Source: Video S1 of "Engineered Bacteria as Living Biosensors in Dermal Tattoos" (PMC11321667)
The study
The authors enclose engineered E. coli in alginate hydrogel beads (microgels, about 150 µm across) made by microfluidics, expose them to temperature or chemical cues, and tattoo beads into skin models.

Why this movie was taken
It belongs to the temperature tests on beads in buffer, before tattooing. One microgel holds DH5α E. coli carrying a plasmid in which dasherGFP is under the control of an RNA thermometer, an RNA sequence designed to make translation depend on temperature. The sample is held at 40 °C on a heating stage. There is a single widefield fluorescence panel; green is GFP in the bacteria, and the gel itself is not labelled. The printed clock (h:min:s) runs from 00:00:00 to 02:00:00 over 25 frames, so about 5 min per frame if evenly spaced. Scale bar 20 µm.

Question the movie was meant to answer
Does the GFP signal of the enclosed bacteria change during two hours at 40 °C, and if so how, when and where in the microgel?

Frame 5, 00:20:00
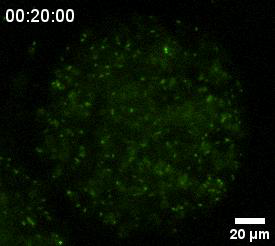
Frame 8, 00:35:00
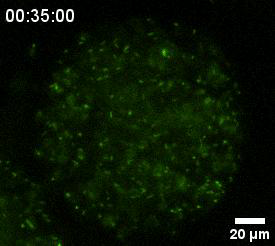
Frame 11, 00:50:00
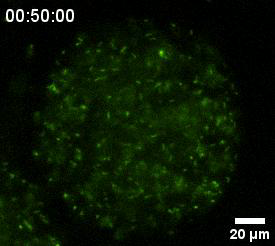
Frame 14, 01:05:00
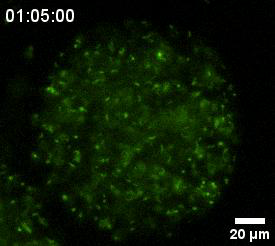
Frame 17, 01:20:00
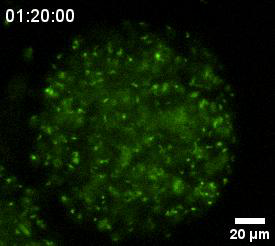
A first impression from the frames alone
GFP signal rises almost exponentially, without a matching increase in cell size. The earlier notes give successive gains of about 1/6, 1/7, just under 1/5, over 1/5 and 1/4 per 15 min, then 1/7 in 10 min. A steady rate of synthesis would give shrinking fractional gains; here the fractional gain is held and then grows. This corresponds to a doubling time of very roughly 50-60 min at the steepest part (my arithmetic, from display values). Instant melting of an RNA hairpin followed by constant translation of a stable protein predicts a near-linear climb. Biomass growth could give an exponential, but the bright points broaden only by about a tenth. Output per cell therefore probably accelerates, for instance as mRNA or ribosome capacity recovers in cells that had been resting in buffer. The similar lag and acceleration in the IPTG bead (Video S2) would then reflect the trapped cells' physiology rather than the sensor. A nonlinear display scale is the main alternative.

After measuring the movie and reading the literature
Accelerating bead glow may partly reflect bacterial growth
The green signal of one warmed bead of bacteria rises faster and faster, as the authors' own graph also shows, but because the bacteria were in nutrient broth and never counted, this movie cannot tell more cells from more glow per cell.

What cannot be tested comes first: cell mass, mRNA and a second reporter were not recorded at 40 °C, and no cooler thermometer movie exists. The cause of the curve is therefore open.

The curve is real in this one movie. Both visible beads brighten at an increasing pace, and 24 of 25 tiles of the main bead are steeper in the second half of the rise. A straight line fits badly; exponential and quadratic curves tie on the offset-insensitive measure. The authors' plot of ten beads has the same shape, and the movie is close to a linear rescaling of it up to 100 min. The quoted percentages and the 50-60 min doubling depend on a drifting, clipped black level; with a free constant the rising part doubles in about 30-35 min.

The claim that cells do not enlarge is not confirmed as worded. Followed one by one from 20 to 95 min, 29 of 38 bright objects widened and 5 shrank; selected late and traced back, 24 of 34 widened. But the median gain is 1.3-1.5-fold, less than the gain in brightness, and slight blur could imitate it. During the steepest stretch the result is null: 22 of 37 and 19 of 36 widened, while their peaks rose 1.4-1.7-fold. That speaks against growth alone, though the test has little power: in Video S2, where cells plainly grow, it finds 8 of 10 forward but only 7 of 12 backward.

The proposed mechanism starts from cells resting in buffer. Methods instead describe exponential-phase cells and beads in LB. Cells in beads grow within two hours at room temperature in Video S3, and constitutive cells without a thermometer also curve upward (Fig S6). Growing cells accumulating stable GFP give an exponential on a constant (inference). I keep growth as the largest contributor, about 55%.

Rising output per cell gets about 30%. Besides peak brightness, Fig S7 supports it: bulk IPTG cultures normalised to optical density still lag and speed up, though in another strain and circuit. The first reader's idea that the shape need not come from the thermometer remains reasonable and untested.

The flattening in frames 23-25 is absent from Fig 3B and coincides with bead movement.

The paper plots the convex curve and mentions the upturn without interpreting it. The nearest opened study measures thermometer-driven GFP with biomass in flasks (PMC13670657). What remains is a caution: unnormalised bead brightness mixes cell number with output per cell.

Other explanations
(1) Rising output per cell, about 30% as main cause: supported by peak contrast rising 1.41-1.74x in f13-20 with little footprint change and by OD-normalised Fig S7 in the IPTG strain. The proposed reason, recovery from rest in buffer, is contradicted by LB in Methods. Cell stacking in depth would also raise peak brightness.
(2) Nonlinear display, about 3%: movie tracks Fig 3B linearly over 20-100 min (r 0.999; free exponent 1.27±0.17, so mild nonlinearity is not excluded), but Fig 3B is itself convex.
(3) Bleaching recovery or stage warm-up, about 7%: authors invoke bleaching for the early dip; unlikely to steepen the curve at 70-100 min.
(4) Focus or stage shift, about 5% as main cause: bead jumps at f21-22 and f24-25 (tracking correlation 0.50, 0.76) and probably contributes to the f23-25 plateau; blur could account for object broadening but would lower local contrast, which rose.

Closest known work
Nearest for the question: PMC13670657 (passages opened), RNA thermometer-controlled EmGFP in E. coli with biomass and specific production rate over time, 25-40 °C; same kind of switch and the normalisation missing here; flasks, not beads, no minutes-scale heat step.
PMC10058504 (passages opened): constitutively fluorescent E. coli in agarose beads, colony area and fluorescence both follow a growth curve; no sensor, 2 h sampling.
PMC2758578 (passages opened): stable GFP accumulates; activity = dGFP/dt/OD.
PMC10602556: abstract only.
Left as new: only whether per-cell output accelerates in thermometer beads, which this movie does not settle.

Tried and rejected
Display fractional gains: black level drifts and clips. First tracking failed after f21 (r 0.55 to 0.30); repeated with patch tracking. Unpaired area as proof of growth: blur of 1 px mimics it, so paired following was run; it supports net enlargement over f5-20 but not within f13-20. S2 as positive control: 8 of 10 forward, 7 of 12 backward, so the test has low power. Exponential fits through f25 are poor. Object count fell 49 to 35, probably merging; not used. My first draft put growth at 70% and per-cell output at 15%; lowered after checks.

